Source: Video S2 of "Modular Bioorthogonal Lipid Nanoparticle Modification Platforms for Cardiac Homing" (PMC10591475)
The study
The authors coat synthetic lipid nanoparticles (LNPs) with a two-part membrane-binding protein and test how the coated particles interact with cultured cells, with and without flow, and with zebrafish larvae.

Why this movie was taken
It belongs to the flow experiments on live mouse C2C12 myoblasts (250,000 cells) adhered in an Ibidi flow channel. The cells had already received LNPs carrying protein 1:2, which joins a GFP membrane anchor to mCherry and the fibronectin-binding bacterial protein CshA. This movie covers the following step: 25 mL of DMEM medium without added LNPs flowing for 15 min at 2 dyn shear stress (37 °C given for the flow experiment). Wide-field microscopy, one merged view. Green is GFP (anchor), red is mCherry (CshA module), blue is Hoechst 33342 (nuclei); cell outlines suggest a transmitted-light layer too, not stated. Frame interval and scale bar length are not given.

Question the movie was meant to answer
During the medium wash under flow, is GFP or mCherry signal seen with the cells, where, and does it change?

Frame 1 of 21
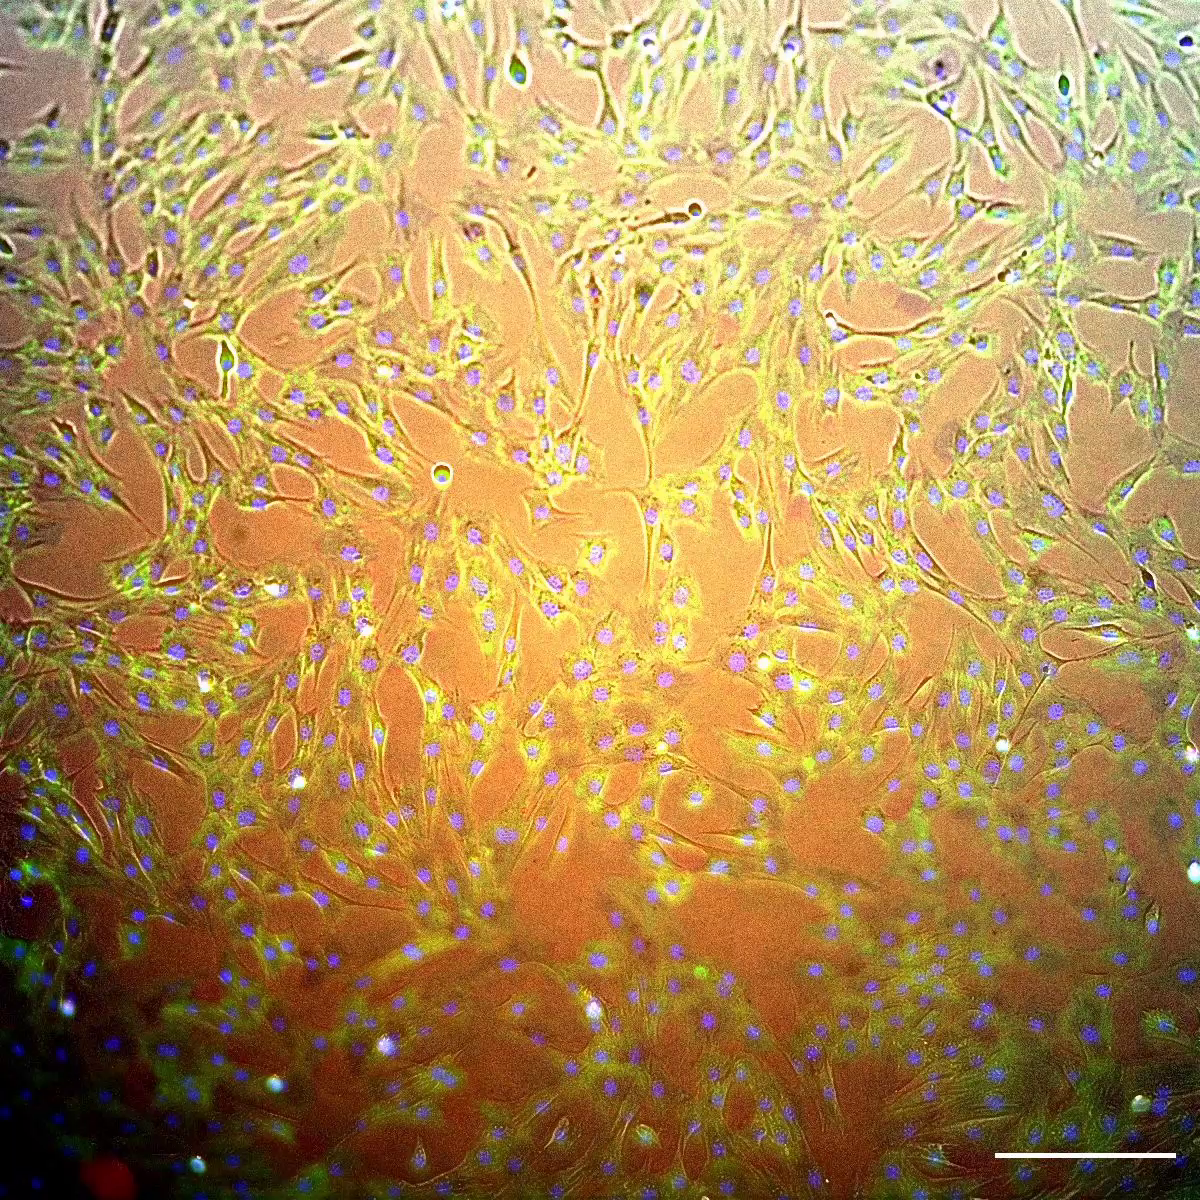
C2C12 myoblasts are mouse muscle precursors that grip the channel floor through integrins bound to matrix proteins, including fibronectin, which proliferating C2C12 cells make themselves (PMC5805355). CshA, a streptococcal adhesin, binds fibronectin, so particles carrying protein 1:2 should be held at cell surfaces and in the surrounding matrix; some may also be endocytosed. The particles have already been delivered. Flowing particle-free medium now tests whether that attachment resists shear and dilution: weakly held particles should wash away, while tightly bound or internalised ones should stay.

At the start, the myoblasts form a well-attached but incomplete network of spindle-shaped and spread cells, mostly with single nuclei, so there is no clear fusion into myotubes. Hoechst picks out bright specks inside many nuclei, consistent with the clustered heterochromatin of mouse cells. A few rounded, bright cells are probably dying, dividing or loosely attached.

GFP signal follows the cell bodies and processes, often strongest around nuclei, which fits cell-associated anchor, though this magnification cannot separate surface from internal particles and autofluorescence may contribute. mCherry signal is broad and extends over cell-free floor, where transmitted light probably adds to it. It cannot be assigned to cells alone: protein stuck to the floor, fluorescent medium or stray light could each contribute. One enclosed gap among the upper myoblasts holds a sharply bordered, darker patch of floor, so this background is not an even veil.

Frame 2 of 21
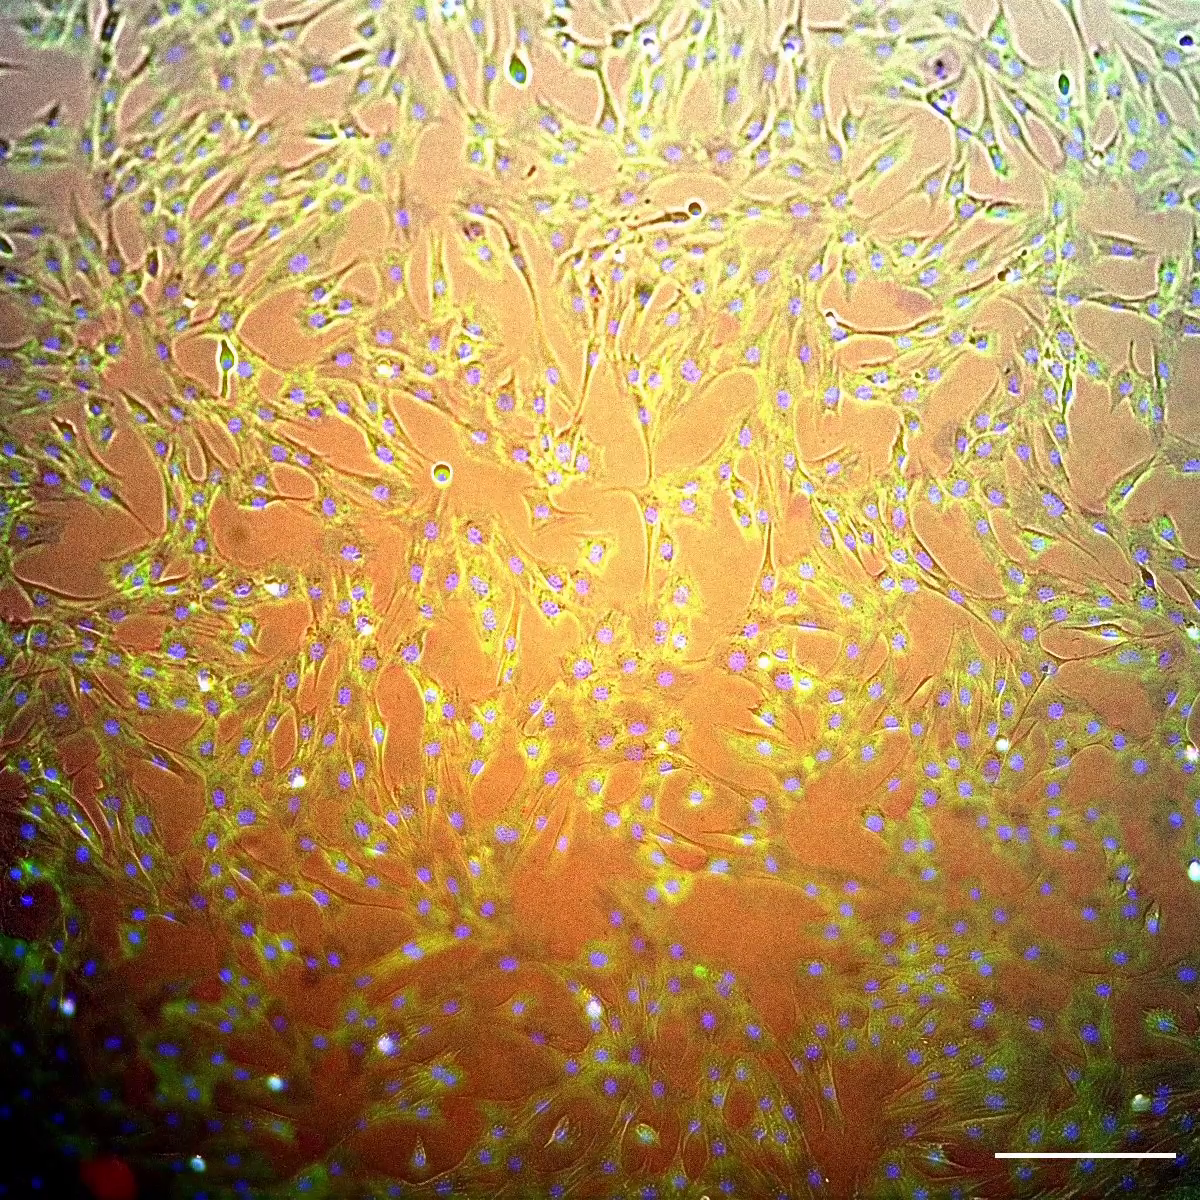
The myoblasts hold their grip on the channel floor over this first interval. The same spindle and spread cells, with their thin processes, keep their positions and outlines, and even the rounded cells, which should have the weakest adhesions, stay in place. Either the shear so far is too gentle or brief to break the integrin-matrix bonds, or the flow has barely begun acting on this field; the frames cannot tell which.

The GFP anchor signal still follows the same cell bodies, with the same small bright spots, so no loss of cell-associated particles is visible yet. The mCherry signal also persists over cells and bare floor alike. The slight brightening toward the dimmer side of the field affects cells and empty floor together, so it probably reflects illumination rather than new binding, especially as the medium carries no added particles.

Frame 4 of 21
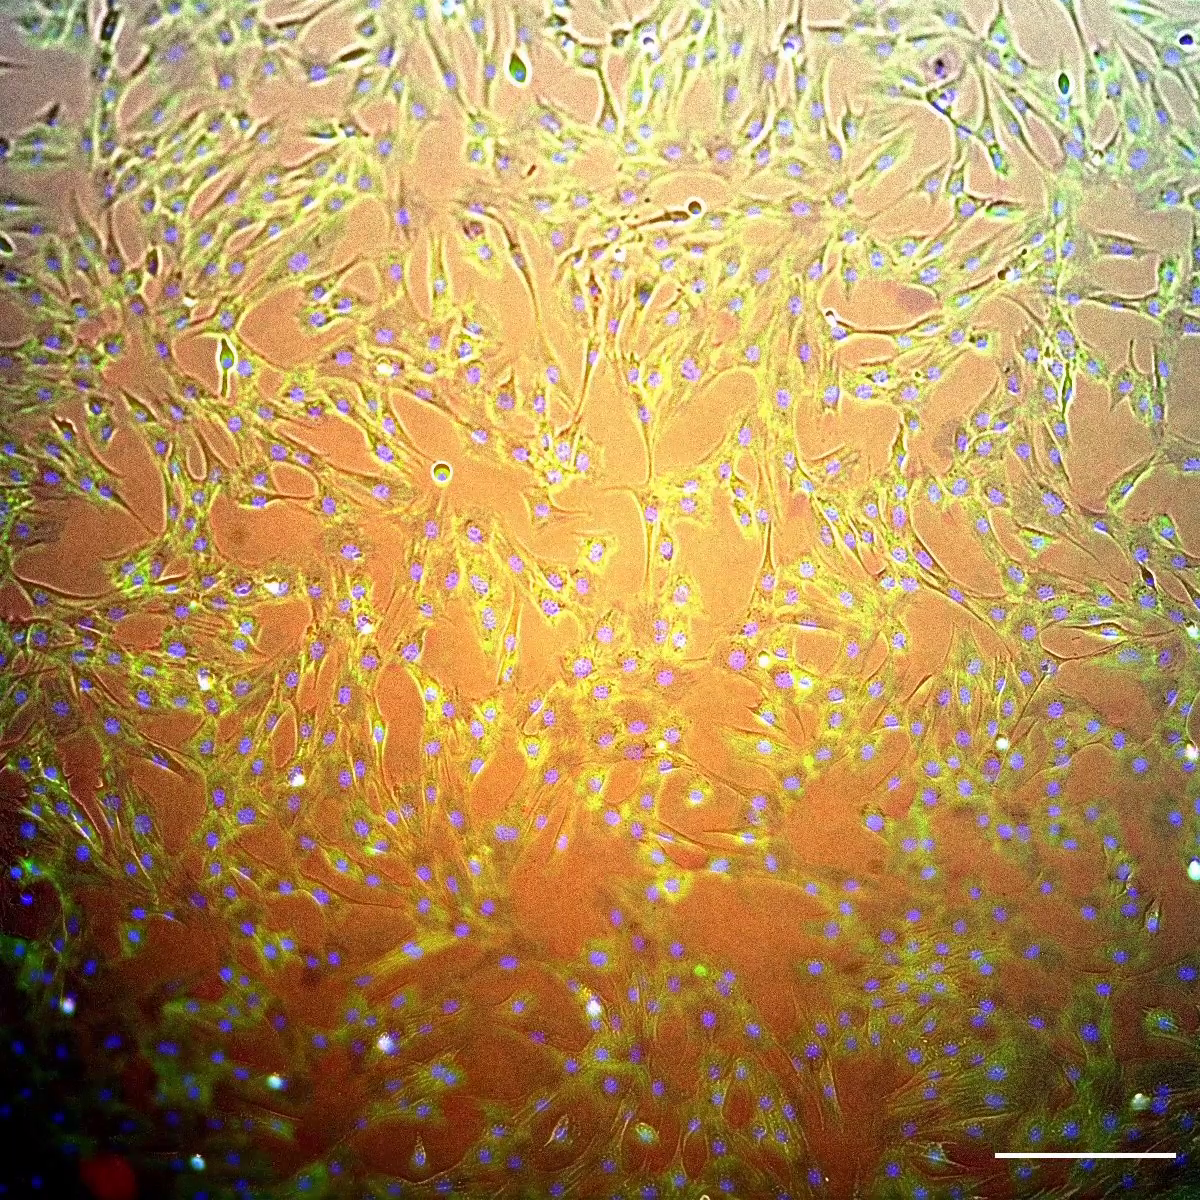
The myoblasts and their marker signals hold nearly steady over this interval. Nuclei keep their spacing, rounded cells remain in place, and the GFP anchor signal still follows the same cell bodies and perinuclear spots. One small exception is a cell margin beside an enclosed gap among the upper myoblasts, which draws back slightly. Cells that remodel their edges routinely do this, so the flow need not be the cause.

No bright streaks cross the field. In two companion flow movies from this study, streaks mark bright material being carried past, so their absence fits medium free of large fluorescent clumps, although single particles would be too small to see.

The mCherry signal persists over the cell-free floor. The darker floor patch beside that moving margin keeps a sharp border, which flowing medium could not hold, so at least part of the floor signal is probably a layer stuck to the surface. The lack of realignment is also unsurprising: in other adherent cells, realignment under flow generally takes hours, longer than this 15-minute wash.

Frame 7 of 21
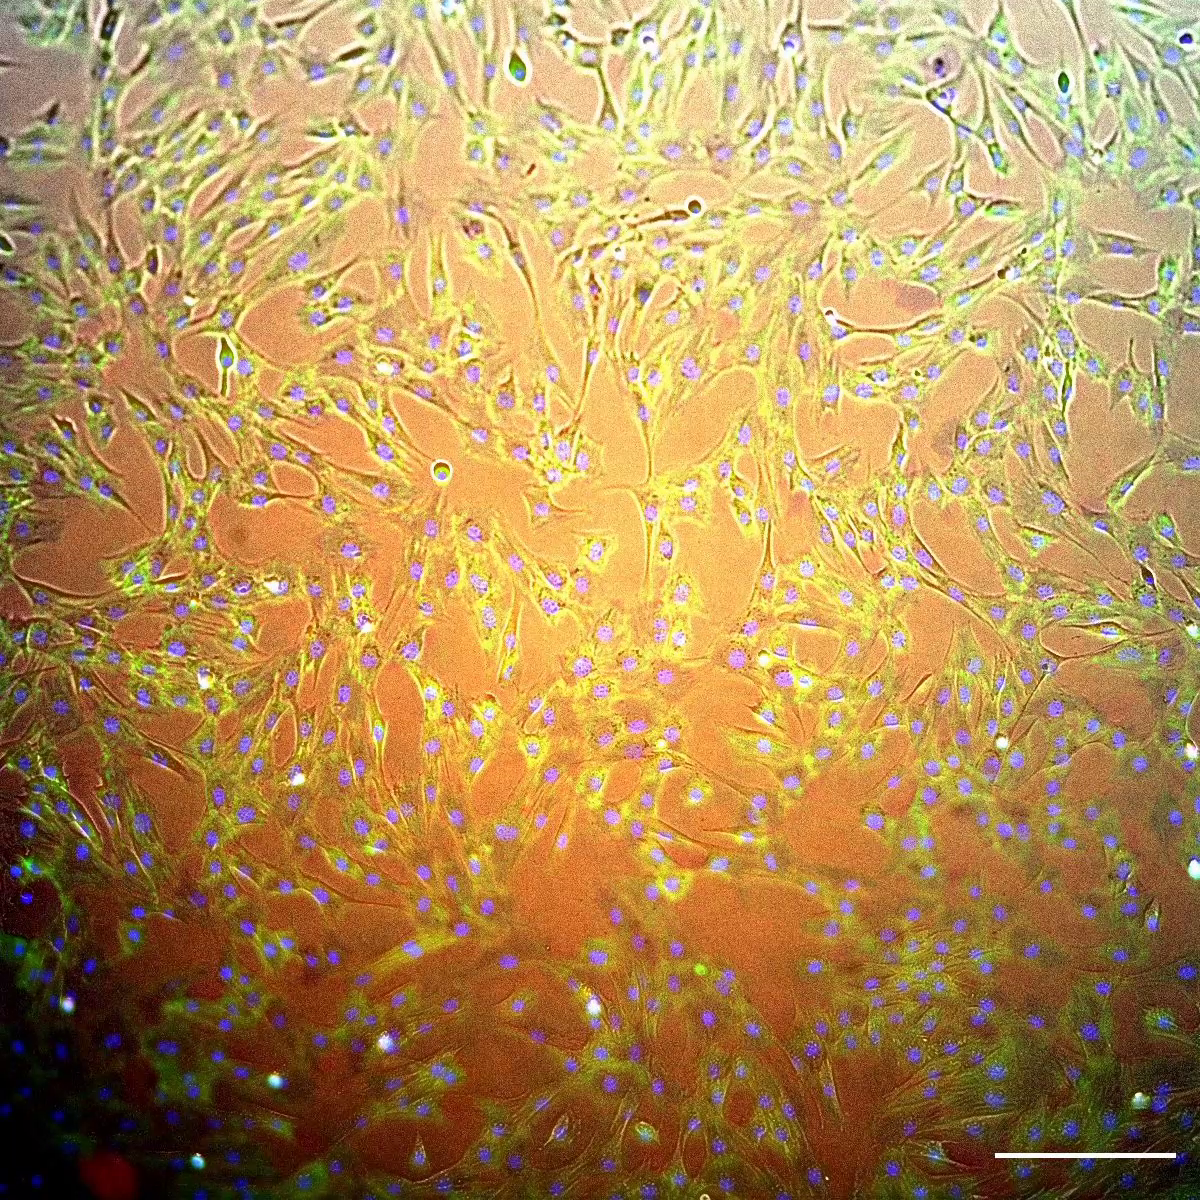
One myoblast near the middle of the field pulls in a flat edge during this interval. A thin sheet had reached toward a neighbouring spindle cell; by the end, the cell has a thick, curved margin facing newly bare floor. GFP signal falls where the sheet has left while the mCherry-channel signal hardly changes, so GFP went with the cell and most of the local mCherry background did not. Such retraction is ordinary in crawling cells, and nothing here ties it to the flow. The other myoblasts keep their places, and their GFP pattern is stable.

The stated wash, 25 mL in 15 min, is about 1.7 mL per minute. Ibidi channels typically hold only tens to hundreds of microlitres, so flow at that rate would replace the fluid many times a minute. If these frames span much of the wash, free particles should already be gone, and the persistent GFP pattern would fit firmly bound or internalised protein. The granules around nuclei in the best-focused cells look mostly dark, so they are probably vesicles or lipid droplets seen by transmitted light and are weak evidence for GFP-filled endosomes.

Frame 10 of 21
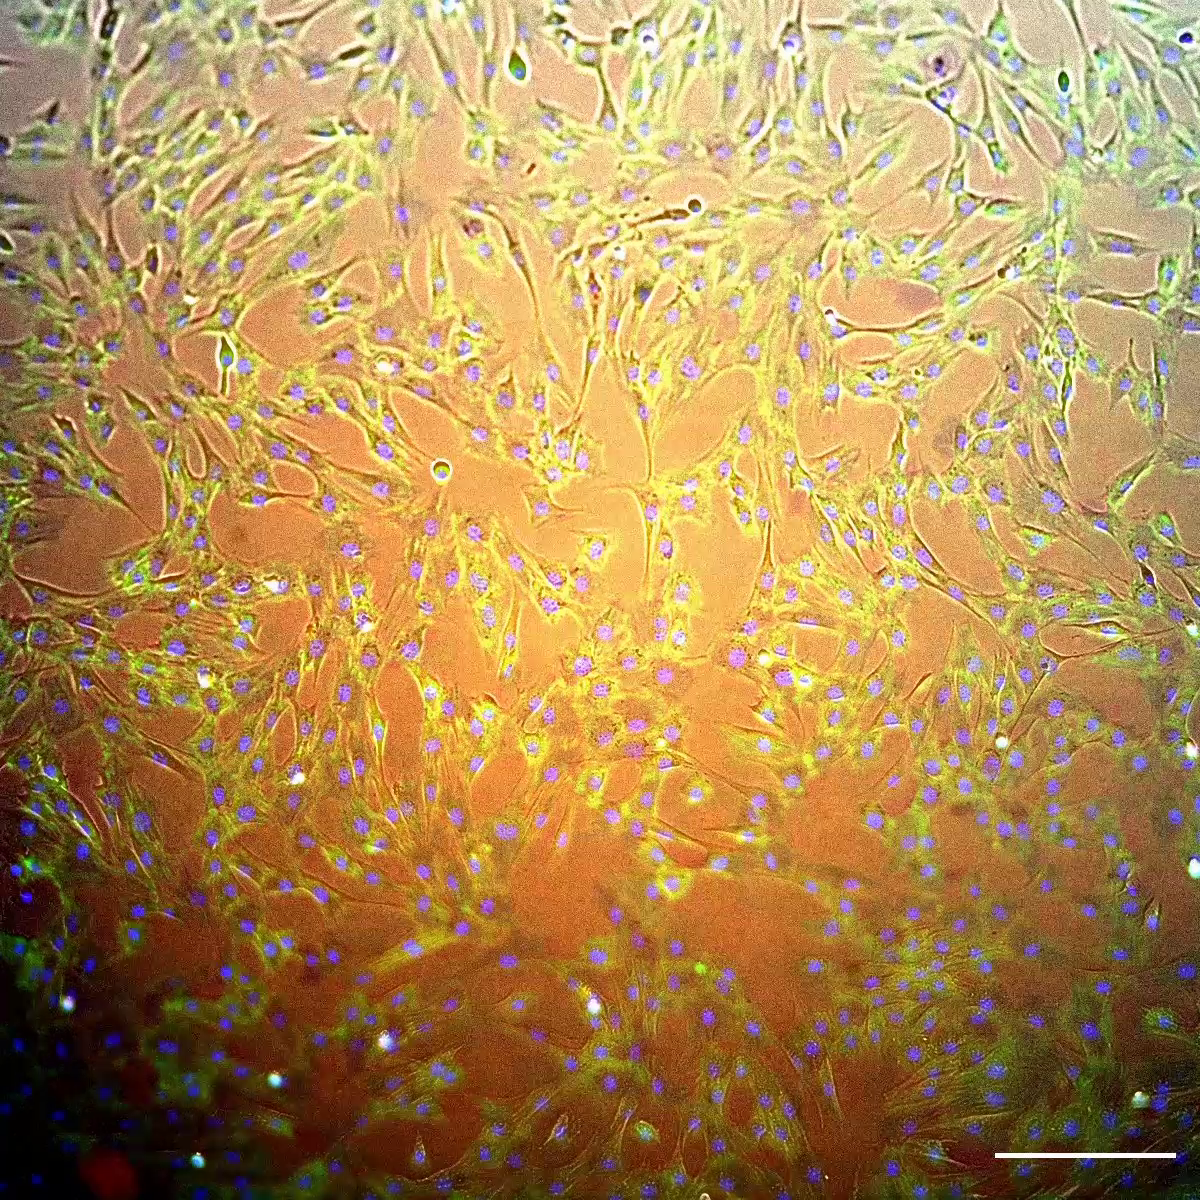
The myoblast near the middle of the field keeps the drawn-in margin it has just formed, with a thicker, darker rim, and one upper myoblast beside a large gap also sharpens its edge. These cells are remodelling locally while staying attached. Elsewhere nuclei, processes and rounded cells keep their arrangement, and the perinuclear GFP pattern persists. mCherry still covers cells and bare floor alike.

The forces help explain this. If the stated shear means 2 dyn/cm², a spread cell of about 1,000 µm² feels roughly 0.2 nN; fibroblasts on fibronectin mostly stayed attached below 100 dyn/cm² (PMC4094514). A surface-bound particle about 100 nm across would feel only hundredths of a piconewton, far below the forces that typically speed the breaking of protein bonds. The wash therefore probably tests spontaneous unbinding and dilution more than mechanical stripping. A single CshA binding domain holds fibronectin with only moderate affinity, about 0.3 µM (PMC10952558), so lasting attachment would probably need many copies per particle, or uptake. Autofluorescence remains possible, and the frames cannot show that CshA-fibronectin binding is responsible.

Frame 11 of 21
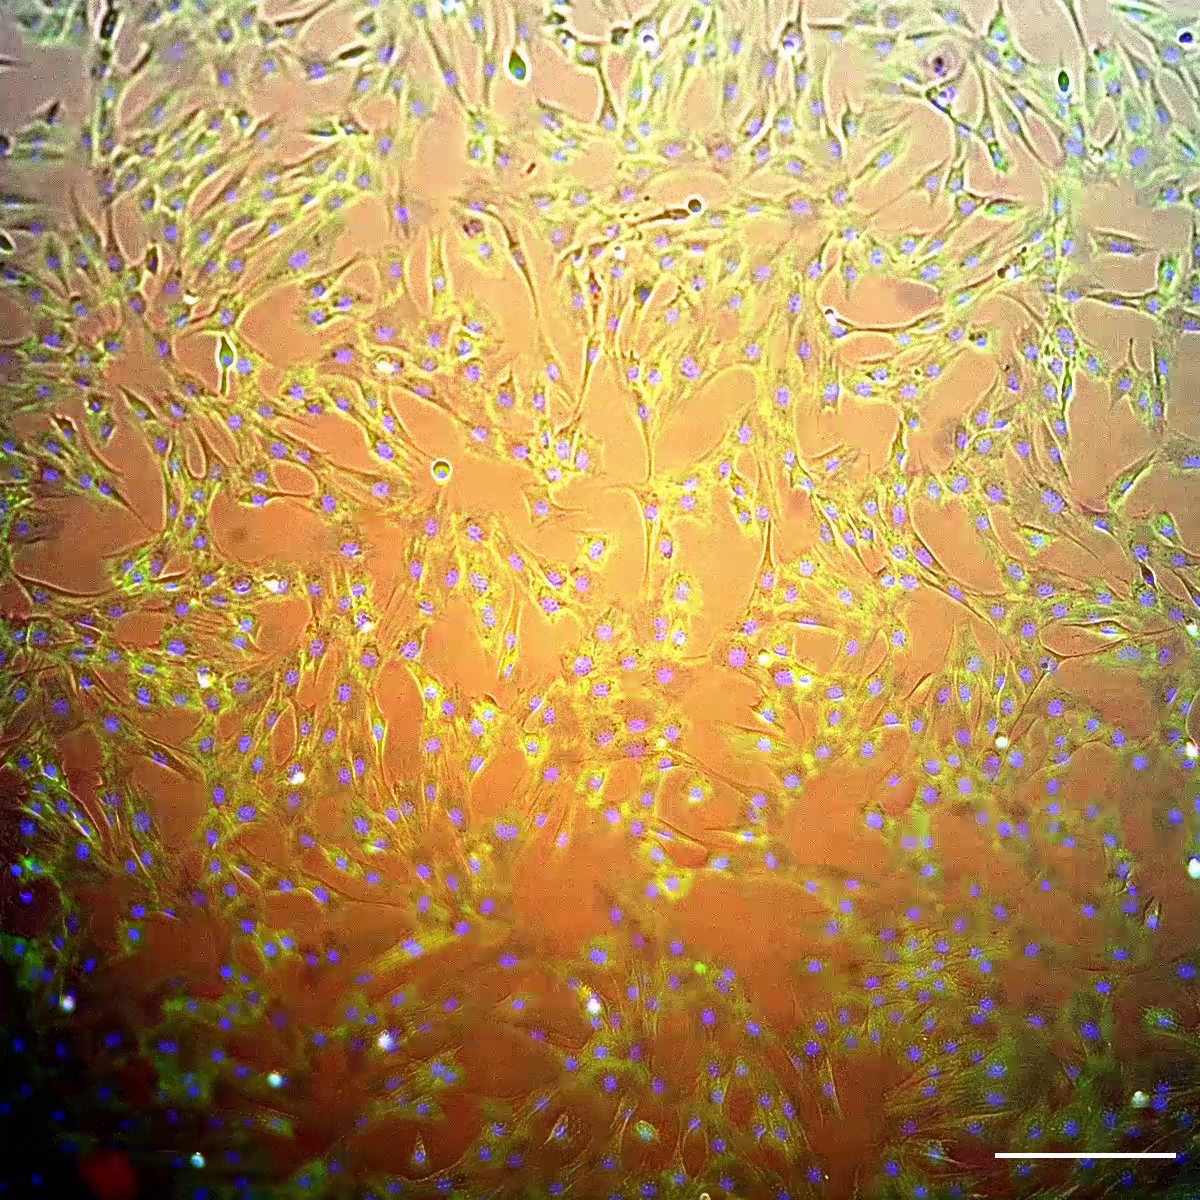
The myoblasts and their GFP anchor signal show no biological change over this interval. The same cells, processes and rounded bodies persist, the recently drawn-in margins keep their shape, and mCherry still spreads over cells and bare floor. The slight brightening and smoother texture affect both alike, so they are not protein gain or loss.

The nuclei offer a rough clock. C2C12 sheets advance into a scratch at about 11 to 14 µm per hour (PMC12717140), or about 3 µm in 15 minutes, perhaps a quarter of a nuclear width. Here the nuclei have slid together by about a third of a nuclear width since the start, which points to a stage or chamber shift rather than migration. With that shared shift removed, almost all have moved less than a tenth of a nuclear width relative to one another. Either much less than 15 minutes has passed or these crowded cells are crawling slowly, so the GFP persistence cannot be turned into a release rate.

